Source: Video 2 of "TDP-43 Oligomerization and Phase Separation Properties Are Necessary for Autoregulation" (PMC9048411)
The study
The authors use purified full-length TDP-43, an RNA-binding protein linked to ALS and frontotemporal dementia, together with human cell lysates and HEK293 cells, to ask how RNA binding and self-assembly relate to the way TDP-43 controls its own level.

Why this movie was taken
It is one of three matched cell-free conditions: no RNA (movie 1), CLIP34 RNA (movie 2, this one) and the non-specific control RNA A(CA)18 (movie 3). CLIP34 is a 34-nucleotide sequence from the 3' UTR of the TDP-43 transcript. TDP-43 and CLIP34 are each at 4 µM, in 150 mM NaCl. No cells are present. The image is greyscale, apparently brightfield, with no fluorescent marker; the objects are what the paper calls TDP-43 condensates. Single panel. The printed clock runs from 0 to about 59 min 39 s over 88 frames, about 41 s apart if evenly spaced. Scale bar 25 µm.

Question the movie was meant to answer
How do TDP-43 condensates behave over time when this RNA is present?

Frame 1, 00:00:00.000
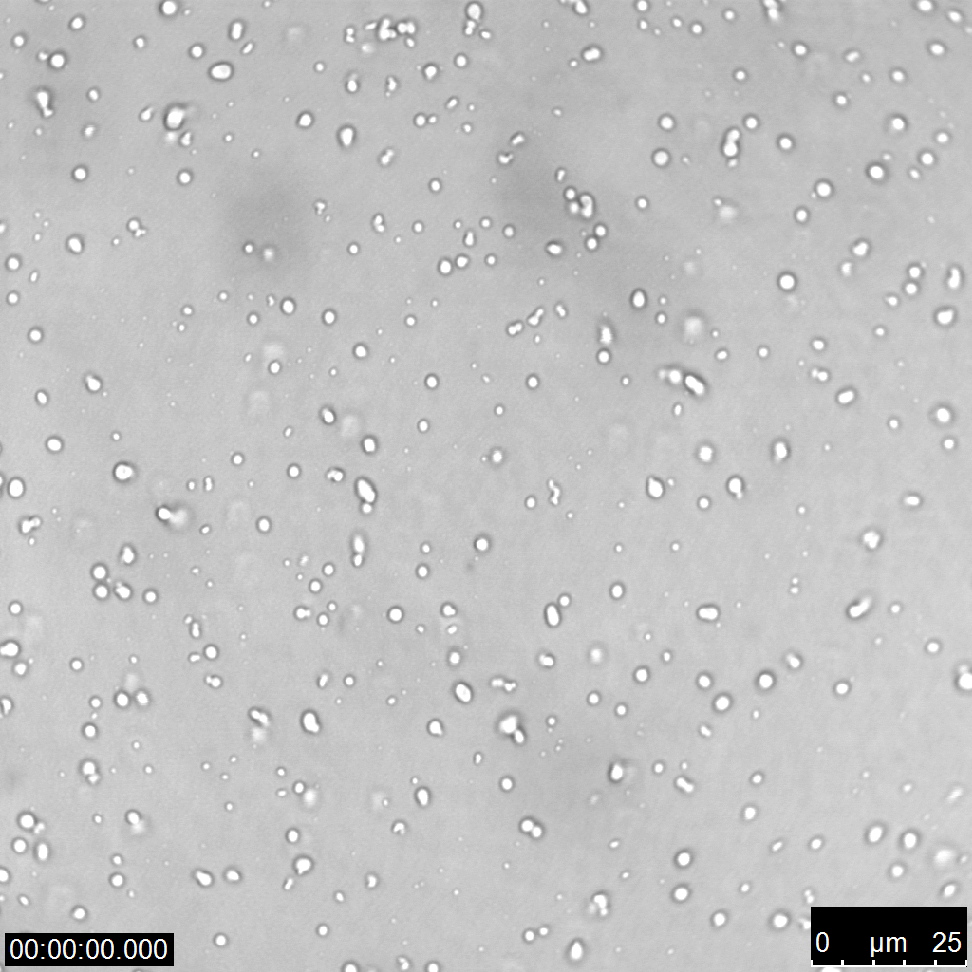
Purified TDP-43 is condensing out of solution in the presence of CLIP34, an RNA from the 3' UTR of its own transcript. TDP-43 binds RNA, preferably GU-rich sequence, through two RRM domains. It self-assembles through its N-terminal domain and its disordered, low-complexity C-terminal domain, whose weak contacts can drive phase separation. In cells, it binds its own 3' UTR to lower its mRNA and so its own level. From other work, RNA can either dissolve such condensates or bridge proteins within them, depending on sequence, length and ratio. Here protein and RNA are equimolar, so the hour tests whether CLIP34-bound condensates stay fluid and fuse, stick without merging, harden or dissolve.

Condensation is already well advanced at clock zero: hundreds of refractile bodies are present, from barely resolved specks to about 2–3 µm across. Many are round, as surface tension would make a liquid. Others are ovals, doublets, or short knobbly chains, which could be fusions caught midway or condensates that adhered and relaxed slowly; one frame cannot separate these. Blurred bodies lie out of focus, probably still settling toward the glass. Brightfield shows dense material but not where RNA is, so CLIP34's presence inside the condensates is an inference.

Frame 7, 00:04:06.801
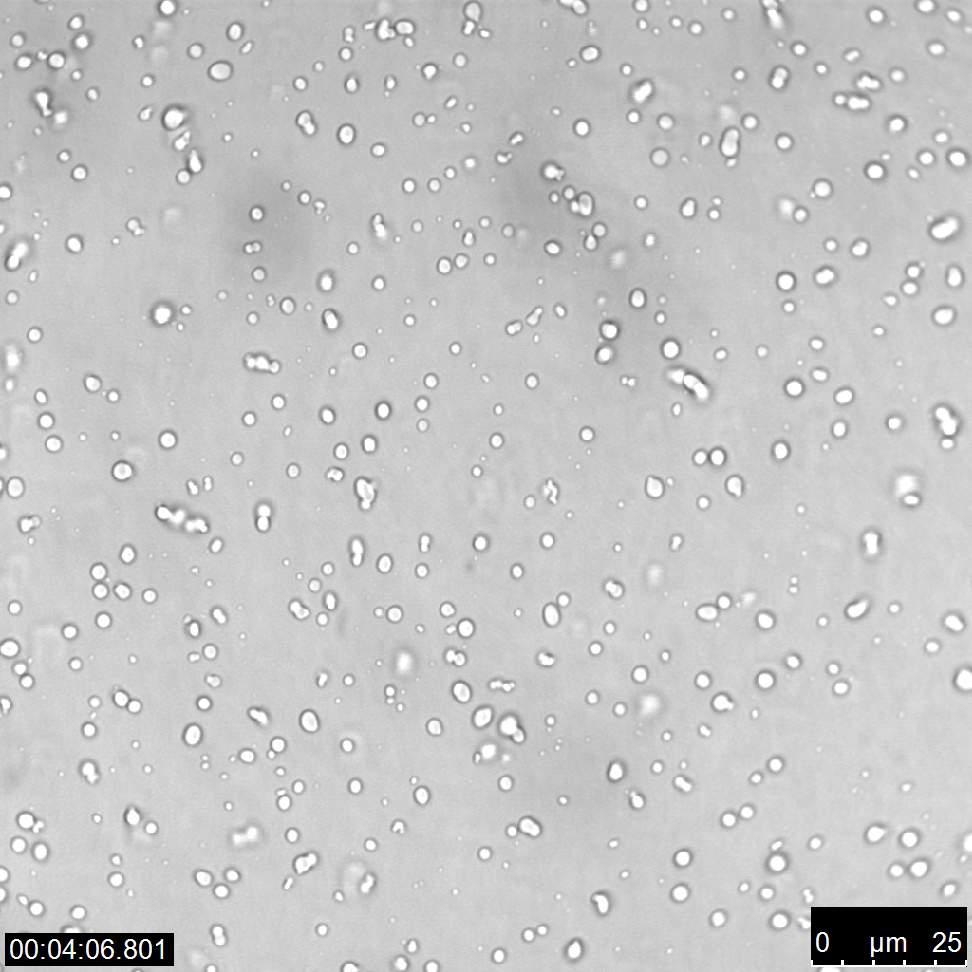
TDP-43 condensates are settling out of the solution onto the glass and joining those already there. The newcomers often appear first as blurred bodies and come into focus at full size, so the rise in number mainly reflects sedimentation rather than new nucleation. Most settled condensates hold their positions for four minutes, probably because they stick to the glass, and many tiny specks persist beside larger neighbours, so Ostwald ripening is not obvious.

Contact does not bring quick fusion. One round condensate left of centre gained a partner by about two minutes, and the pair is still necked two minutes later; nearby, a short cluster has lengthened into a knobbly chain. Low-viscosity droplets this size would normally round up within seconds. Yet some earlier lobed bodies now look smoother and more oval, although a slight focus change could contribute. The material is therefore probably viscous or partly gelled, with slow, incomplete coalescence; adhesion to glass may add drag. CLIP34's own contribution needs the no-RNA movie.

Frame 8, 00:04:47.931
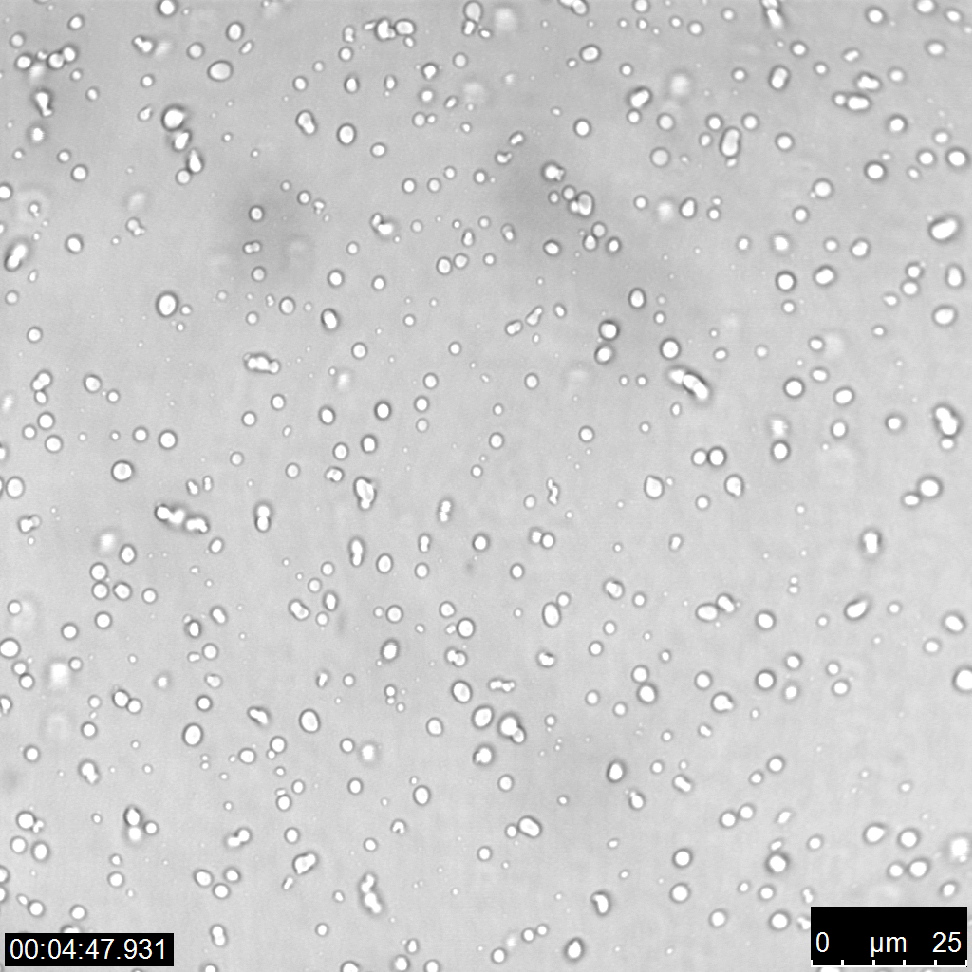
TDP-43 condensates are still raining onto the glass, and some land on or against settled ones, so the surface population grows by delivery and sticking. Several bodies blurred 41 seconds ago are now sharp at full size, including a large round one beside a small oval at right, which supports sedimentation rather than new nucleation.

Right of centre, a round condensate beside a hovering one has become an elongated, angular body, probably because the newcomer landed on it and joined only partly. One blurred, elongated body at lower left has come into focus as a doublet, so some condensates had already paired in suspension. Adhesion to glass therefore cannot be the only cause of pairing, though it may still slow rounding.

The older necked pair left of centre and the long knobbly chain near it have barely relaxed, and many closely spaced neighbours remain separate. This again fits viscous or partly gelled material, but 41 seconds is too short to distinguish slow flow from arrest.

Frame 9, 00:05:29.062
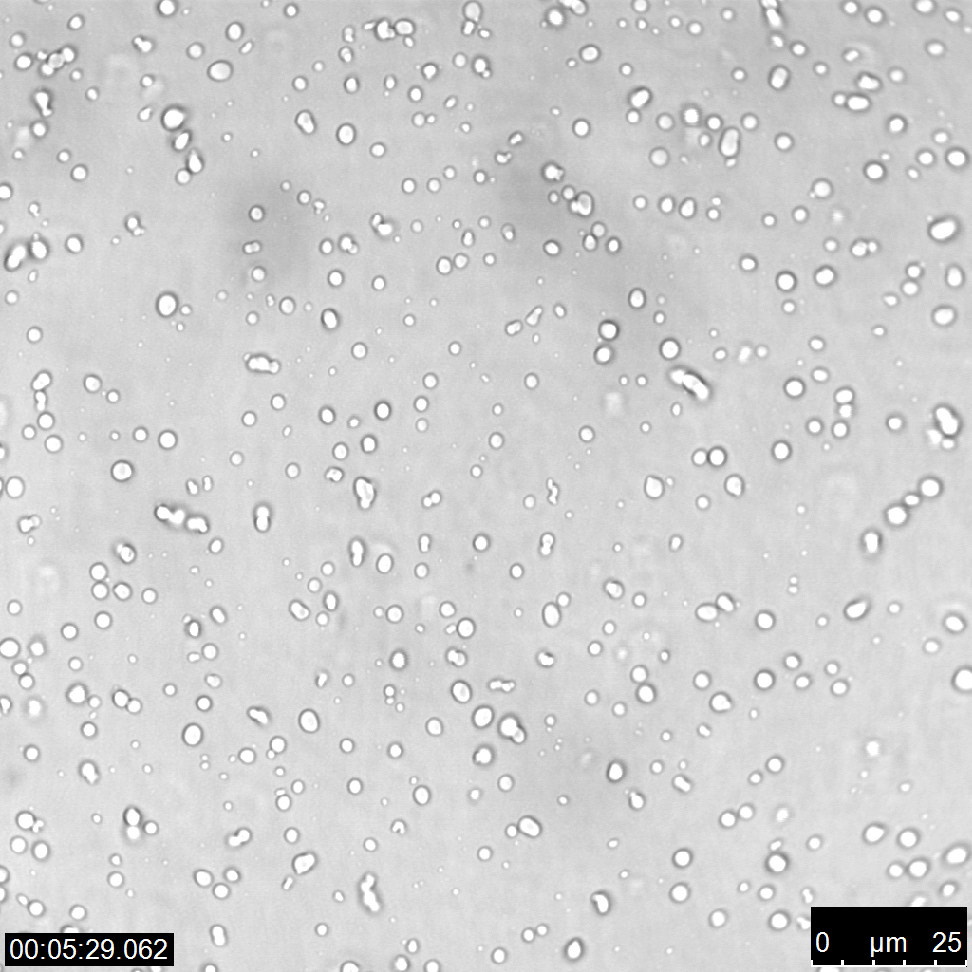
TDP-43 condensates keep arriving from suspension and building clusters by contact rather than merging into larger spheres. At right, a newly settled large condensate now lies against the small member of an existing pair, making a row of three with each body still distinct. Nearby, another newcomer is joining a lobed cluster. At lower left, a large body that hovered as a blur 41 seconds ago has come into focus beside a small settled condensate; it is already lobed, so it had probably picked up a partner before landing.

Attachment to glass is not universal: several sharp condensates have shifted. Near the centre, one doublet seems to have moved and turned as a unit without rounding, which, if it is the same doublet, suggests that its members hold together more firmly than they hold the glass.

One hovering body has disappeared above a round condensate at right; rapid fusion is possible, but drifting away is equally plausible. The long chain is essentially unchanged, again favouring slow or arrested coalescence.

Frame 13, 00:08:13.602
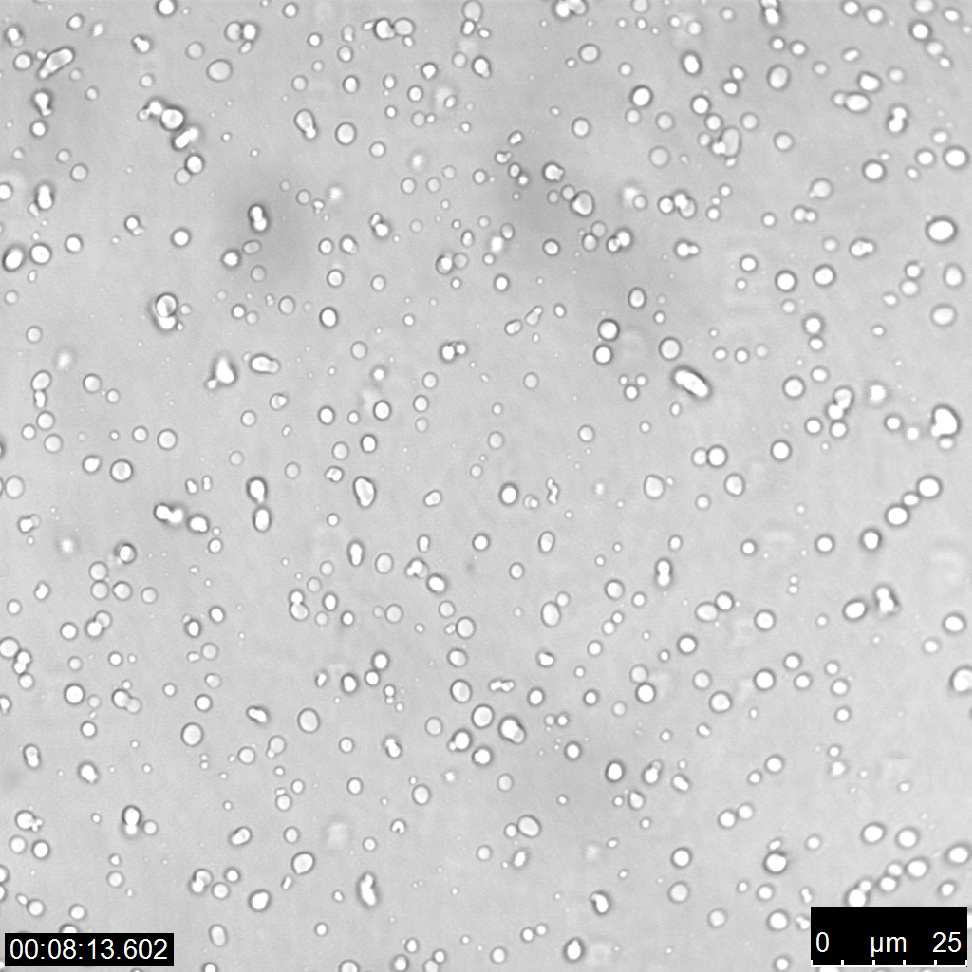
TDP-43 condensates are now visibly coalescing, but over minutes, so several contacts that looked stalled were slow fusions. Right of centre, a chain of three bodies has shortened into a smooth rod, the smaller angular body formed by the recent landing has become nearly round, and the lobed cluster at the right edge is more compact. Left of centre, a doublet has rounded into an oval while a newcomer that landed beside it remains distinct. Surface tension is evidently pulling the material together against high internal viscosity, perhaps with drag from the glass. This weakens my earlier emphasis on arrest, at least for these bodies. Other joints persist, including the lower-left pair, so fluidity or contact may vary.

Sedimentation continues, adding sharp bodies beside or over settled ones. Many older condensates look paler, with weaker rims, than newcomers beside them. They are probably wetting the glass and flattening, which thins their optical path; a focus shift could contribute. Dissolution is less likely, because their outlines have not shrunk.

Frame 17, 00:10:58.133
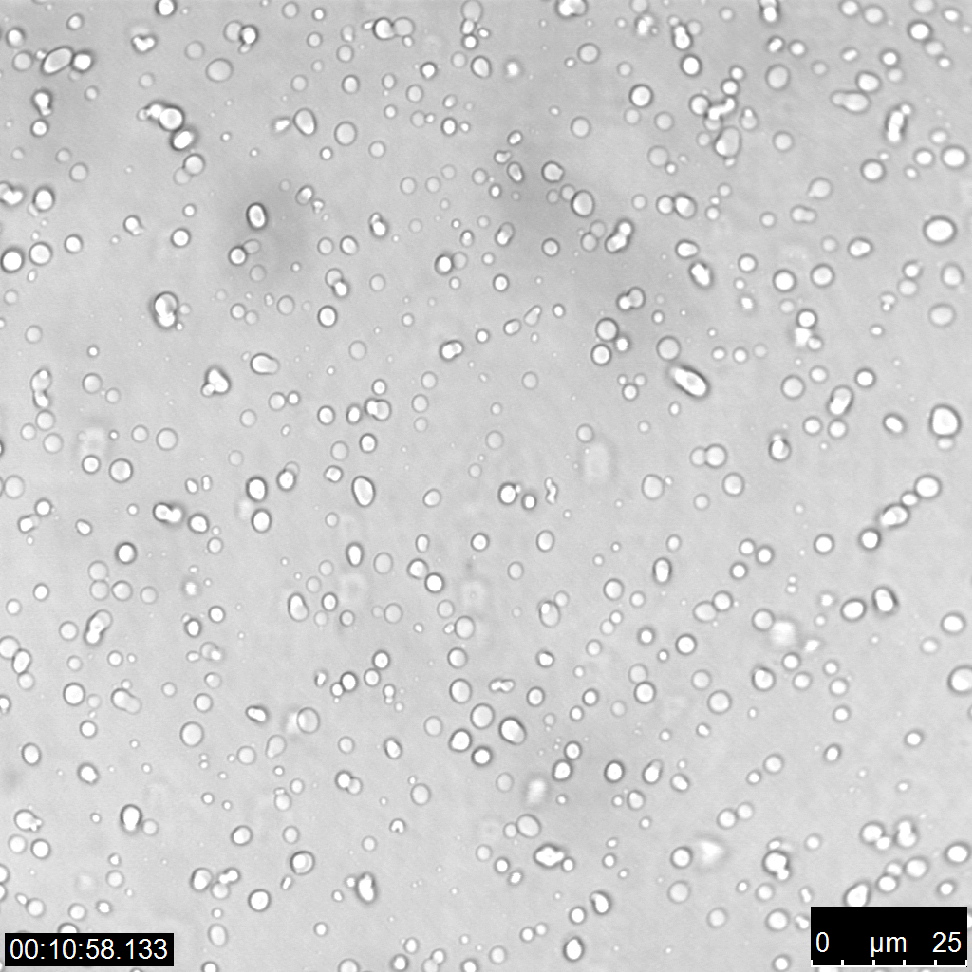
TDP-43 condensates are still relaxing as slow liquids, and coalescence now keeps pace with new contacts at many sites. The necked doublet at upper left has filled its neck over under three minutes to become an oval, as has one right of centre, and the lobed cluster at the right edge is nearly round. This strengthens the case for viscous flow over general arrest.

Fresh contacts follow the same course: at lower left, a newcomer landed beside a pair, first making a row of three, and the joints have since partly smoothed. Nearby, a bright condensate and its paler neighbour have blended into a sausage of more even contrast, probably as material spreads between them.

Arrest remains possible locally. The dumbbell left of centre and small crooked chains barely change, although they are no larger than bodies that have rounded, so some material may be stiffer or more firmly pinned to the glass. Sedimentation continues, and older, pale condensates keep their outlines, giving no sign of dissolution.

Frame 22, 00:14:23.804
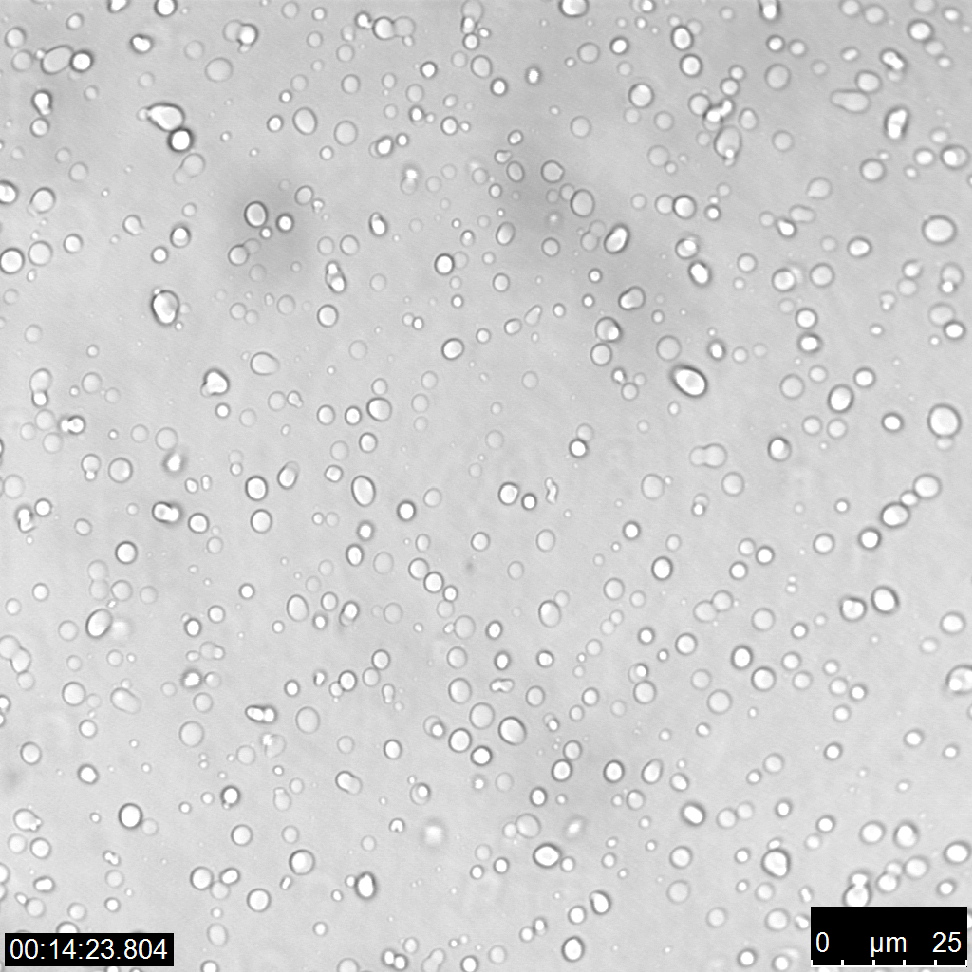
TDP-43 condensates keep rounding up over minutes, which further supports viscous liquid behaviour. The smooth rod right of centre has shortened and widened into an oval, the lobed cluster beyond it has become a compact ovoid, and the lower-left dumbbell has filled its neck. Minutes to relax a body a few micrometres across suggest an inverse capillary velocity (viscosity over surface tension) of very roughly 100 s/µm, an upper bound if the glass adds drag.

Older, paler condensates fuse differently. Two touching ones right of centre have lost the boundary between them yet keep almost the same elongated joint outline. Probably the interior mixes while the flattened edge stays pinned to the glass, so an unrounded shape need not mean a solid interior.

The tiny crooked chain near the centre remains unchanged despite its size, so local gelation or pinning is still possible. Newcomers still land, but fewer hover above the glass, perhaps because the suspension is emptying.

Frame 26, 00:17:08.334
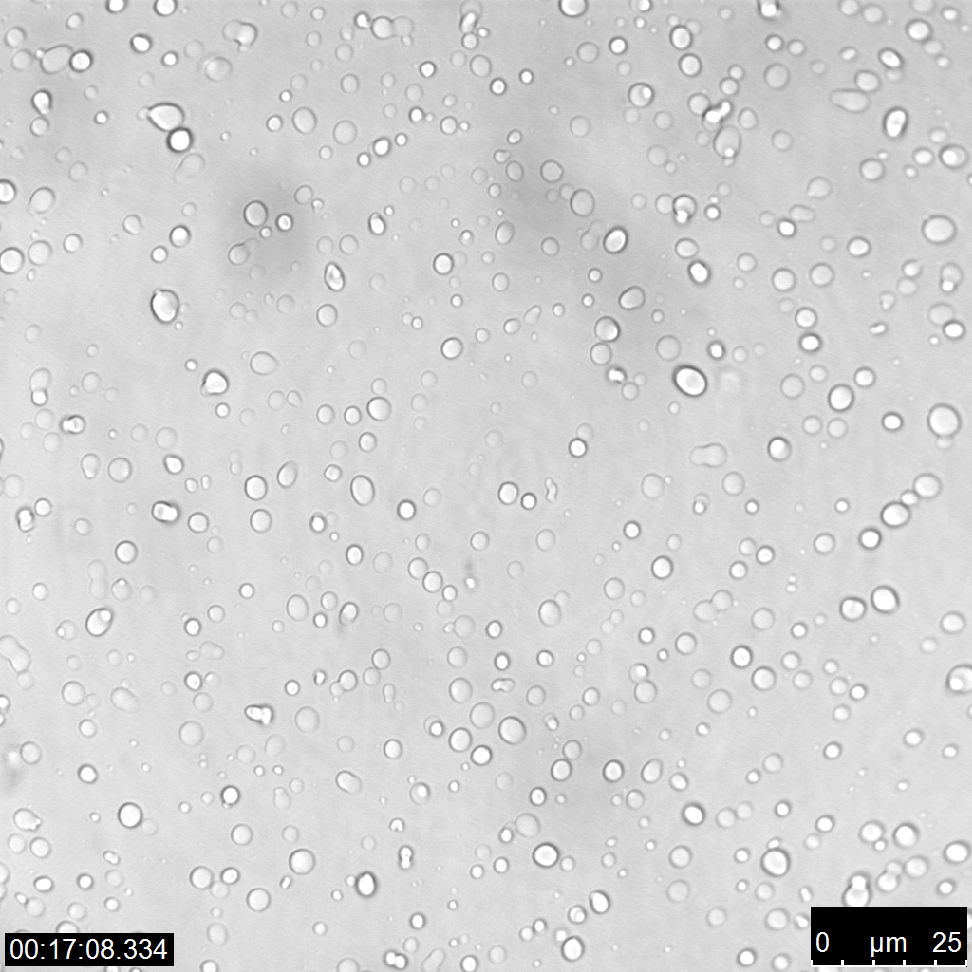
TDP-43 condensates continue to coalesce by slow flow, and several contacts that were still lobed have now relaxed. A dumbbell near the upper right has become a smooth oval, the knobbly body above it has also rounded, and a cluster left of centre has drawn into a compact spindle. The former rod right of centre is now slightly broader, so its last rounding is slower than the early filling of its neck, as expected when surface tension has less curvature left to act on.

Pale condensates behave as before: a touching pair at the left edge has lost most of its dividing boundary while keeping an elongated outline, which again fits interior merging with a pinned edge.

A few bodies still settle, and one has landed on a condensate right of centre, but most of the surface population holds its place and size. The small crooked chain remains unrelaxed after several more minutes, making local stiffness or strong pinning more likely there, though not distinguishing them.

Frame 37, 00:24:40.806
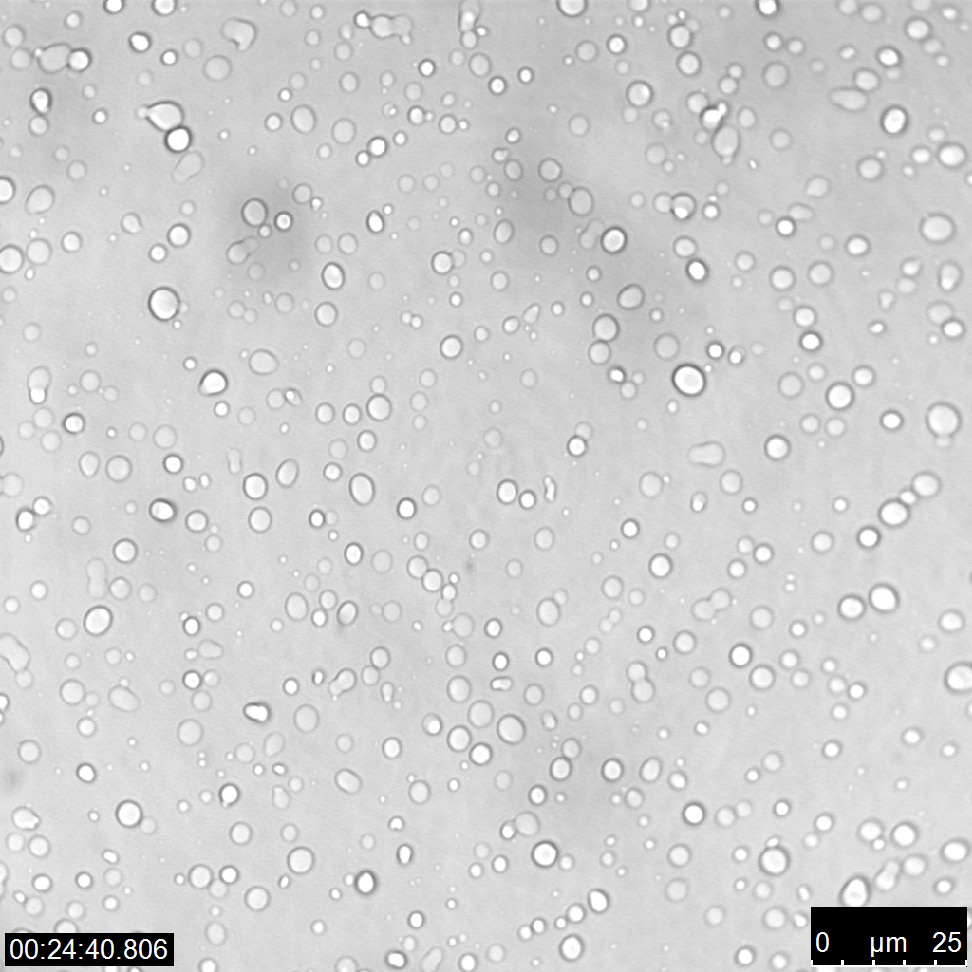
TDP-43 condensates are finishing fusions begun earlier, so most refractile bodies are now smooth and near-round while few new contacts form. The former rod right of centre has become almost circular, about 16 minutes after it was a rod; the lobed body at left has rounded too, and a knobbly cluster lower down has drawn into a compact ovoid. Such full relaxation shows that much of this material still flows at 25 minutes, with no clear hardening yet.

Flattened condensates follow a different course. At the upper left, touching pale bodies have merged into a lobed patch without rounding, and older pale pairs keep their long outlines, again consistent with edges pinned to the glass. The crooked chain near the centre now joins this group: its kinks have largely smoothed, leaving a short bent rod nearly as long as the chain. It was therefore slow rather than arrested, and pinning explains it better than stiffness. Neighbours in the row at right stay distinct despite lying almost in contact, probably because adhesion stops them closing the gap.

Arrivals are now rare, so the suspension is probably nearly depleted. Isolated condensates have not shrunk; those sharp at six minutes now look almost a fifth wider and much paler, as spreading on the glass would give, although focus affects the apparent width. Neither dissolution nor appreciable Ostwald ripening is evident.

